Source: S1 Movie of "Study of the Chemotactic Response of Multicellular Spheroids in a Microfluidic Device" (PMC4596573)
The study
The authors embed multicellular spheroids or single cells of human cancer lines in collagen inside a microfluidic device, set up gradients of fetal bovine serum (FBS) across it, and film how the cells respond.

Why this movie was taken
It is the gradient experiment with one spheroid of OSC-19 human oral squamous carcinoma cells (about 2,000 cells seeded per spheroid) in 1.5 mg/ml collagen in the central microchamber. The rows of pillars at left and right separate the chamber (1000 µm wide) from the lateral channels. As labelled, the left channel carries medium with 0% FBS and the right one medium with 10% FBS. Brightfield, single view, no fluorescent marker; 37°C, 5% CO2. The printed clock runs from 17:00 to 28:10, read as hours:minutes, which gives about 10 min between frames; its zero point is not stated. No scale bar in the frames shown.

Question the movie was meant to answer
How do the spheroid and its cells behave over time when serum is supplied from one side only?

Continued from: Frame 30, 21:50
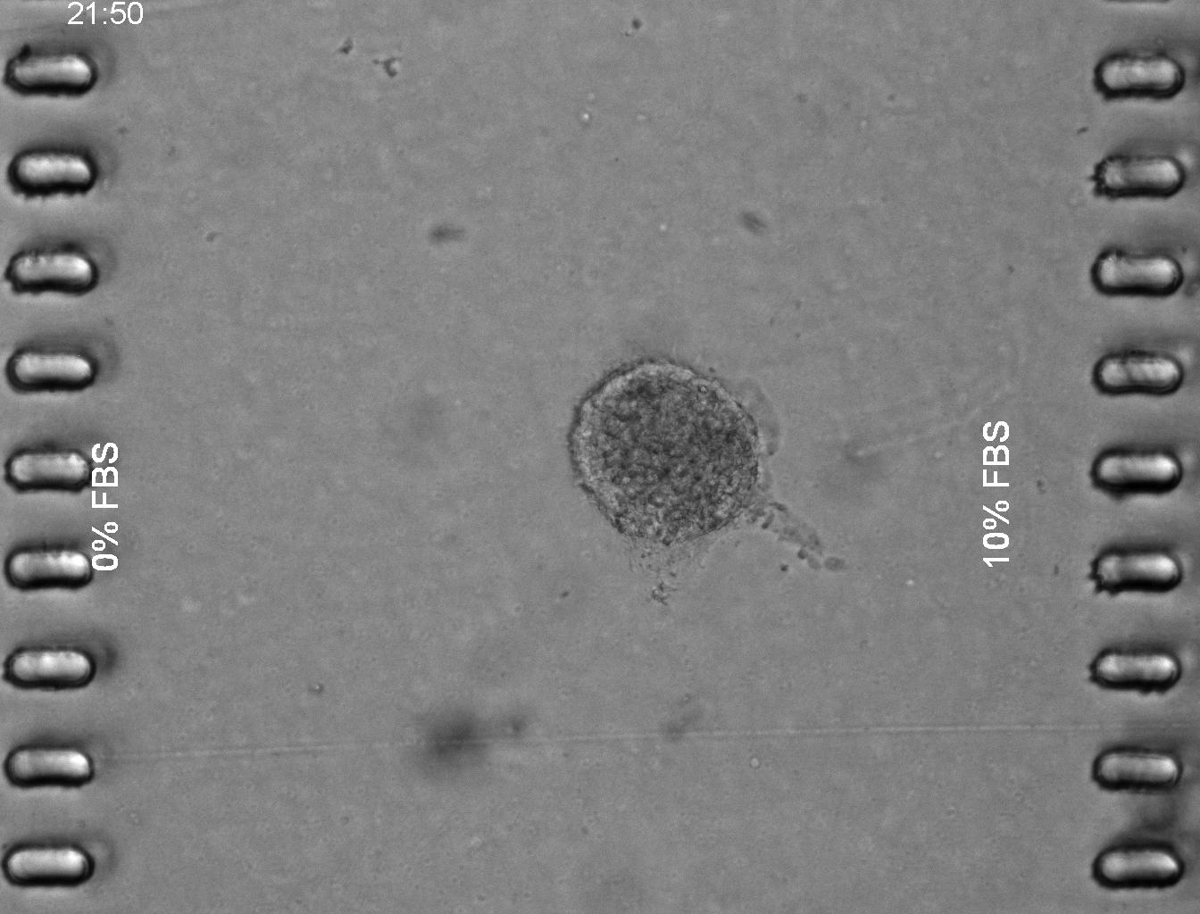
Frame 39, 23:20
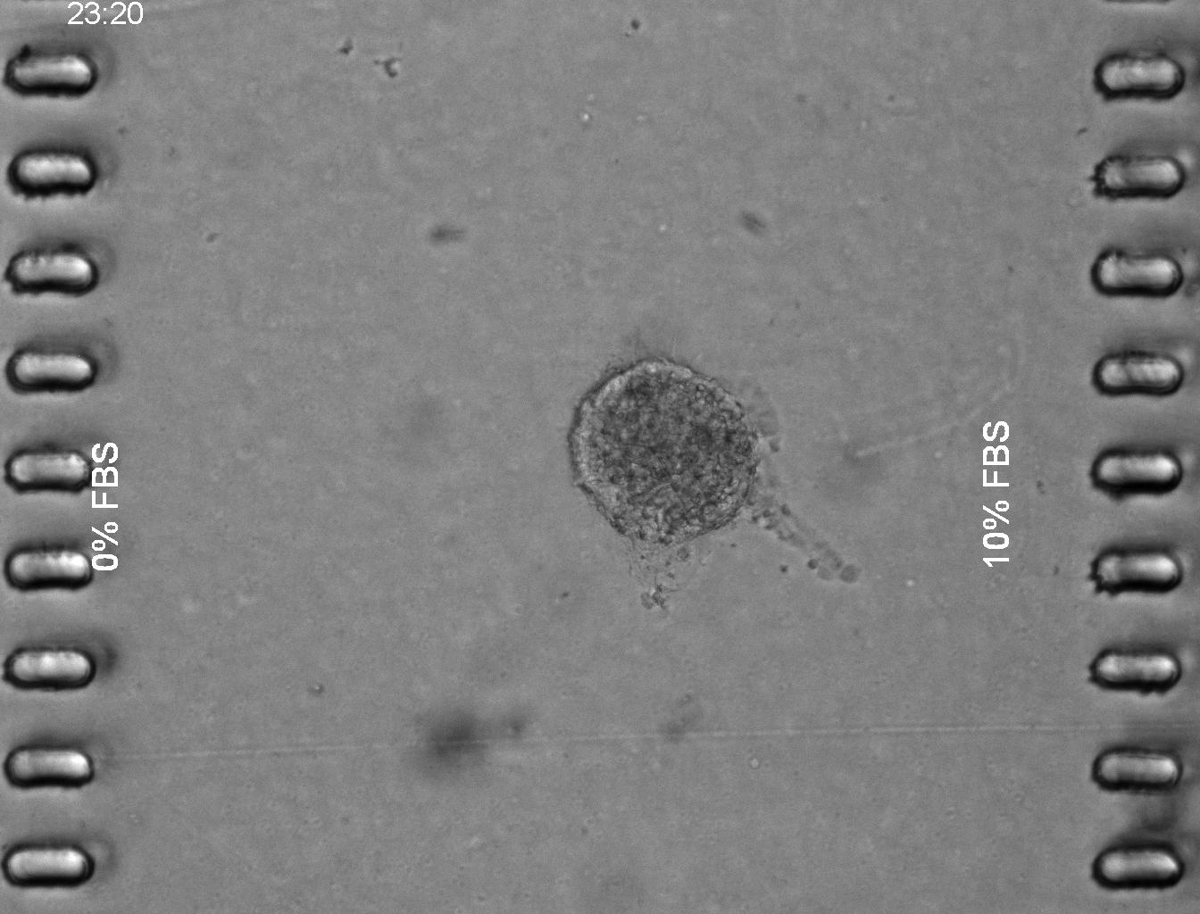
A follower catches the leader, and the strand's front closes up again. The pale gap behind the leading cell stays open until about 22:40. Meanwhile the cell with a dark spot on the veil-facing side covers roughly 30 µm in ninety minutes, about twice the leader's 14 µm, and by 23:20 it lies directly against the leader's rear. The path the leader has already opened probably lets a follower move faster than the cell cutting it. The small pale body that had been nearest the leader advances more slowly and now sits to one side with the dark round body, so the second place in the file has changed hands.

The stretch nearest the spheroid looks thinner and straighter, which fits the outer cells moving out faster than the spheroid refills the track. The course remains oblique, about 30–35° to the gradient.

The veil becomes more granular without spreading outward. In the wedge, a rounded lobe appears beside the tip cluster, which advances about 5 µm, and cell bodies are more distinct. Opposite the wedge, slightly toward the serum-free side, a faint branched outgrowth now reaches roughly 25 µm from the spheroid, though it is out of focus. The margin directly facing 0% FBS remains smooth.

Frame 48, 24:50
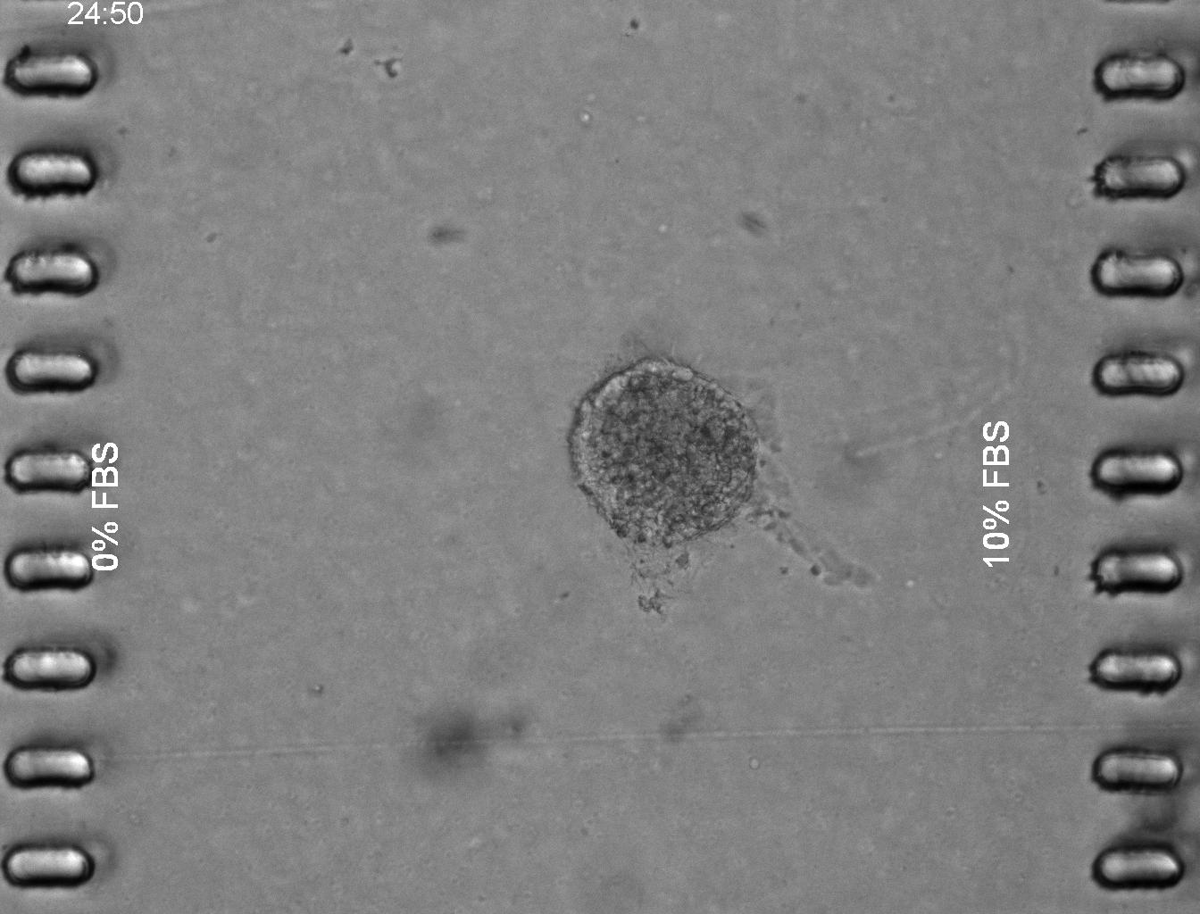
The strand's front changes shape as it advances. The rounded leading body seen at 23:20 becomes flatter and more tapered, while the tip gains 11–14 µm in ninety minutes, now only about 15° off the direct line to the 10% FBS channel. The leader is probably elongating as it grips collagen ahead, with its body following by actomyosin contraction. This is the first clear turn toward serum, so it is suggestive, but one turn could also follow local collagen fibres. The cell that caught up with the leader stays pressed against its rear.

Behind the front, the spheroid appears to be reinforcing the strand's base. A thin cellular margin now bridges the inward-curved corner between veil and strand, becoming clearer from about 24:00. Cells from the veil or spheroid edge are probably spreading along the existing strand, which would counter the thinning noted at 23:20, although better focus could make a faint sheet easier to see.

The wedge's tip gains at most about 5 µm, with a darker cell body more distinct inside it. The faint outgrowth opposite the wedge persists without clear lengthening, and the margin directly facing 0% FBS still shows no outgrowth.

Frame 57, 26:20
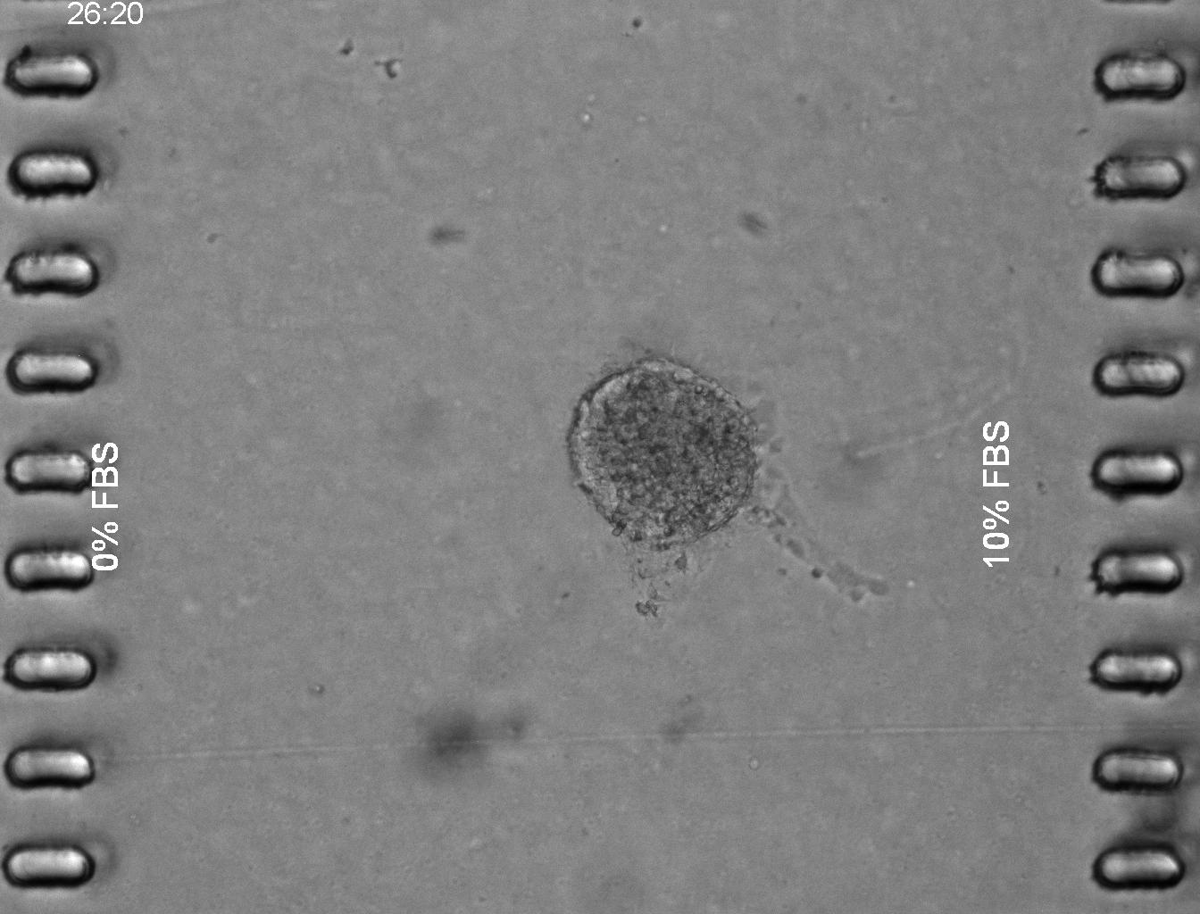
The invading strand keeps its slow pace, but its front swings back to an oblique course. The tip gains about 15 µm in ninety minutes at roughly 35–45° to the gradient, so the turn toward 10% FBS seen at 24:50 does not last. That looks more like a leading cell probing its way through uneven collagen than steady steering by serum, although a shallow gradient could also bias direction only weakly.

The order of cells behind the front is still changing. The small pale body that lost second place at 23:20 moves nearly 30 µm along the strand's outer edge, faster than the leader, and now juts sideways from the strand as a distinct lobe. The spotted follower keeps its place behind the leader, and the two form a bulkier front. The displaced body may be a follower that found the track occupied and was squeezed out. The dark round body, which had travelled with the strand since the start, moves only about 3 µm and is dropping behind; it may be a rounded or dying cell that was carried along.

The thin margin bridging strand and veil persists, supporting real spreading there. The wedge's tip cluster compacts and shifts outward by about 5 µm. The margin directly facing 0% FBS remains without outgrowth.

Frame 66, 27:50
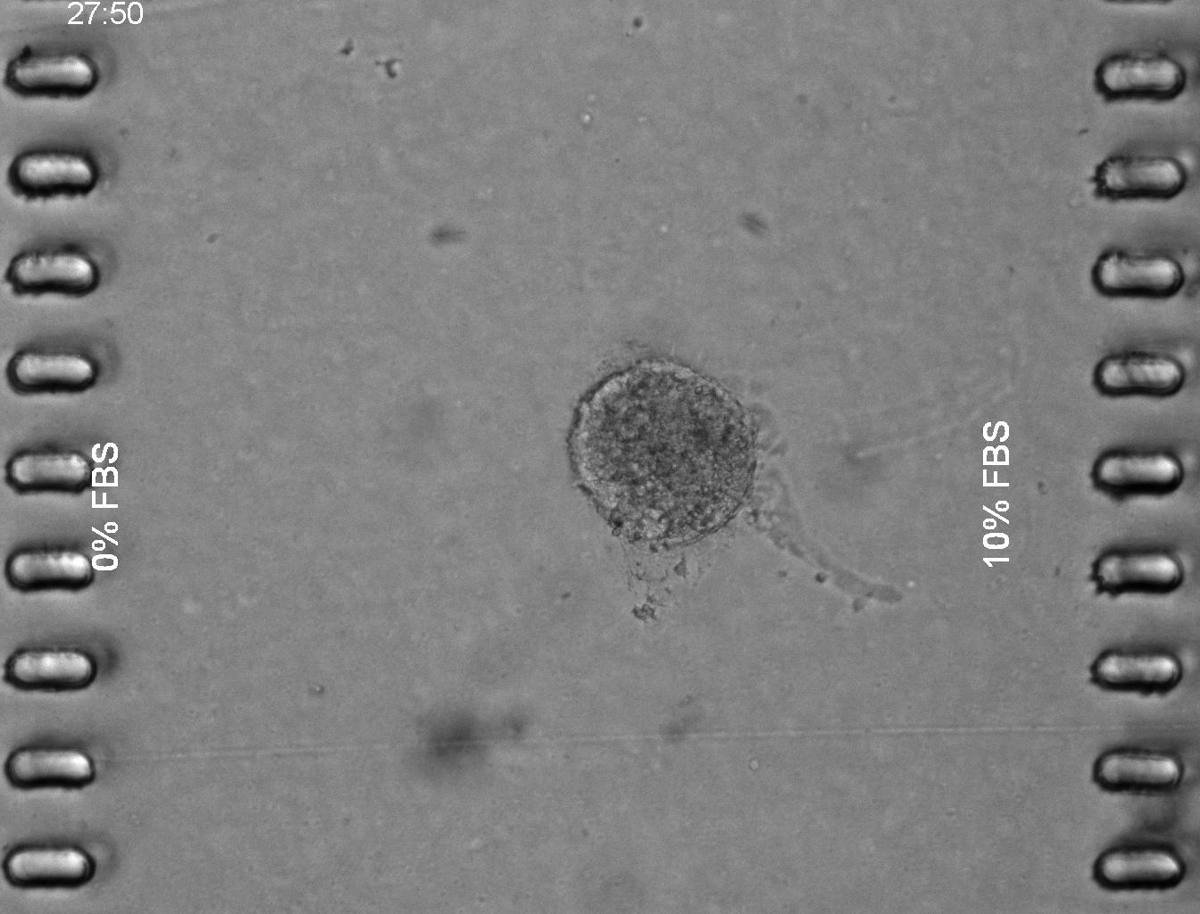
The spheroid's invading strand is still advancing, and its cells now look drawn out into a smoother, more continuous cord. The front gains 18–19 µm in ninety minutes and tapers into a narrow leading body. The separate cell outlines behind it become harder to tell apart, so followers are probably elongating along the opened track under tension from the leader, although a slight focus change could soften their borders. The course becomes shallower, from about 30° to roughly 20–25° off the gradient axis in the last hour. The front is therefore edging toward serum again, but its earlier turn was short-lived and this one may also be.

The small lobe that was squeezed out of the strand shifts about 10 µm sideways, away from the veil, while the front moves past it. It no longer advances along the strand, so it is more probably being left behind than leading a branch, but it remains attached.

The sheet bridging veil and strand has a firmer outer edge, consistent with continued spreading there. The wedge's tip cluster creeps another 6 µm or so, slightly toward the serum-free side, and the margin directly facing 0% FBS shows no outgrowth.

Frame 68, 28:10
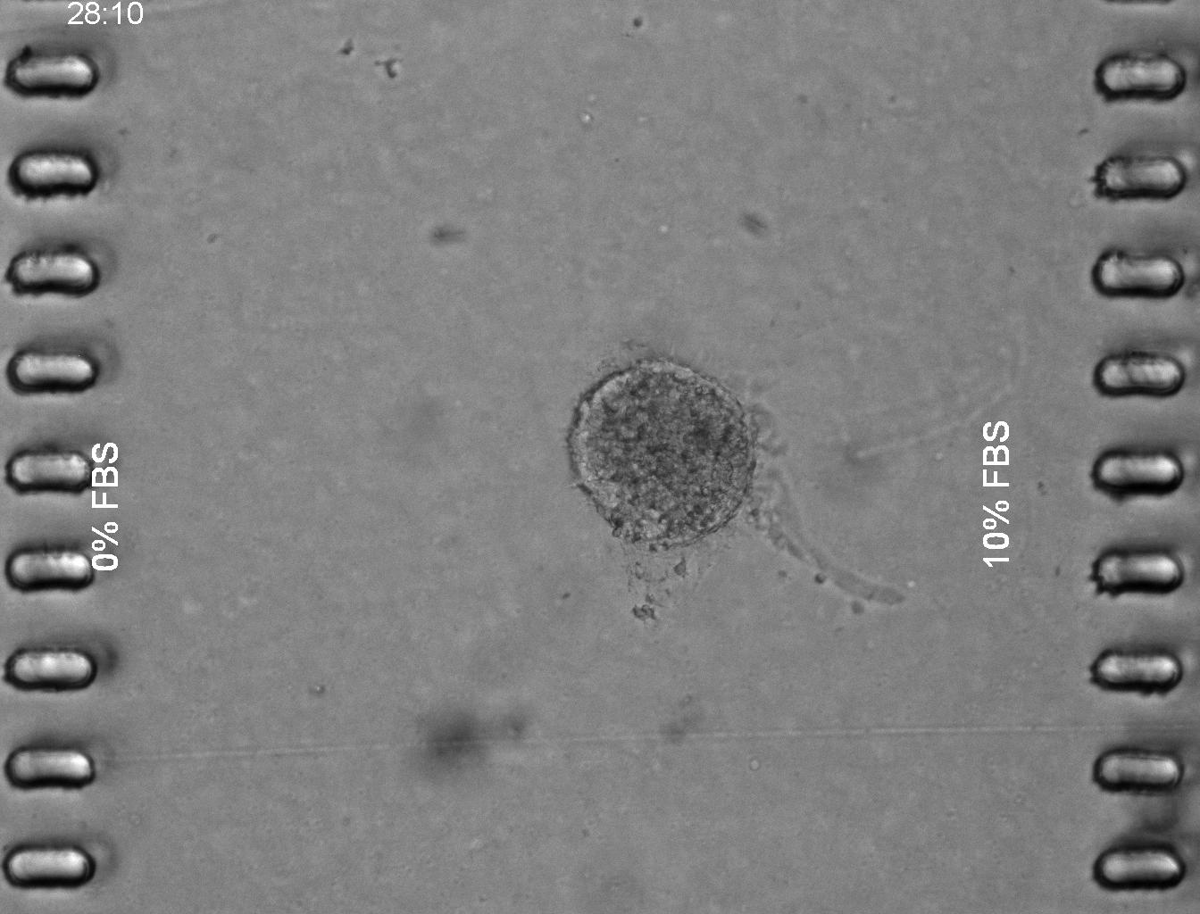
The strand keeps lengthening as a smooth, cohesive cord. Its front gains about 3 µm in twenty minutes, close to its usual pace, on an oblique course toward 10% FBS. The cells behind it look more evenly drawn out, which fits followers elongating under the leader's pull. The small side lobe is now round, and a pale gap separates it from the strand. It has probably detached and been left behind as the cord straightens, though a fine attachment could be unresolved. The bridging sheet persists, while the wedge and 0% FBS margin show no clear advance.

Since 17:00 the strand's tip has gained roughly 115 µm, about 100 µm of it along the gradient, with no comparable outgrowth toward 0% FBS and no scattering beyond this one rounded body. The spheroid therefore invades collectively, with a serum-side bias, but mainly through one strand that already existed. Without a uniform-serum or reversed-gradient control, this movie cannot separate chemotaxis from locally stimulated motility, persistence along an opened path, or matrix differences.

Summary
The OSC-19 spheroid invades collagen mainly as a collective strand: a leading cell probably grips and opens the matrix while followers move in behind, though adhesions, proteolysis and fibres are not resolved. It was already asymmetric at 17:00, with a veil and branching protrusion on the serum-facing flank and a wedge across the gradient. The tip gained only about 5 µm until 18:00, when cell bodies bulked up at the protrusion's base. It was moving by 18:50, then gained about 10–14 µm per hour, reaching roughly 115 µm of total advance by 28:10. The leader was visibly separated from its neighbours from about 21:40 to 22:40, until a faster follower closed the gap. Another body was displaced sideways and left behind by 28:10. Cells spread between veil and strand from about 24:00, and by 27:50 the strand was a smooth cord. The wedge tip crept about 35 µm over the whole movie while the wedge became sparse and clumped. A faint outgrowth also appeared opposite the wedge, reaching roughly 25 µm by 23:20. The spheroid body kept about the same size, and its margin directly facing 0% FBS produced no outgrowth.

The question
The movie answers it partly. With serum supplied from one side, the spheroid holds together and sends one strand obliquely toward 10% FBS, about 30–35° off the gradient, without general single-cell scattering (17:00, 20:20, 24:50, 28:10). This differs from the paper's U-87-MG spheroid, whose cells leave singly on several sides in a 0–1% FBS gradient. The bias is real here but incomplete, because the wedge advanced across the gradient and slightly toward the serum-free side, and the faint outgrowth lies opposite it. Whether serum guides direction remains open. Strand and wedge existed at 17:00, this is one spheroid, the gradient itself is not visible, and there is no uniform-serum or reversed-gradient comparison. Locally stimulated motility, persistence along an opened path and uneven matrix remain alternatives.

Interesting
The strand's one clear turn toward serum (24:50) reversed by 26:20, but its averaged course bent modestly, from about 37° off the gradient axis before 21:50 to about 29° after. This could mean weak steering or fibre guidance; breast tumour leader cells are known to protrude along aligned collagen (PMC10760762). Confidence is moderate for the bend, low for the cause. Reversing the gradient mid-invasion while imaging collagen by reflectance would separate them.

The cell behind the leader changed: one follower travelled about twice as fast as the leader and took second place by 23:20, while the body it passed moved along the edge, jutted out by 26:20 and ended apart. Moving along an opened track may be easier than cutting it. In other collagen invasion models, leaders that run low on energy are replaced by followers (PMC11348062), but here the same leader appears to stay in front. Confidence is high for the rearrangement, low for the cause. Labelled membranes and an ATP reporter would test it.

The wedge thinned and left a dark tip clump while the strand prospered. Its cells could be dispersing, dying or short of serum signals. Confidence is moderate for the change, since focus could exaggerate the thinning, and low for the cause. Nuclear tracking with a death reporter, compared under uniform serum, would distinguish these.

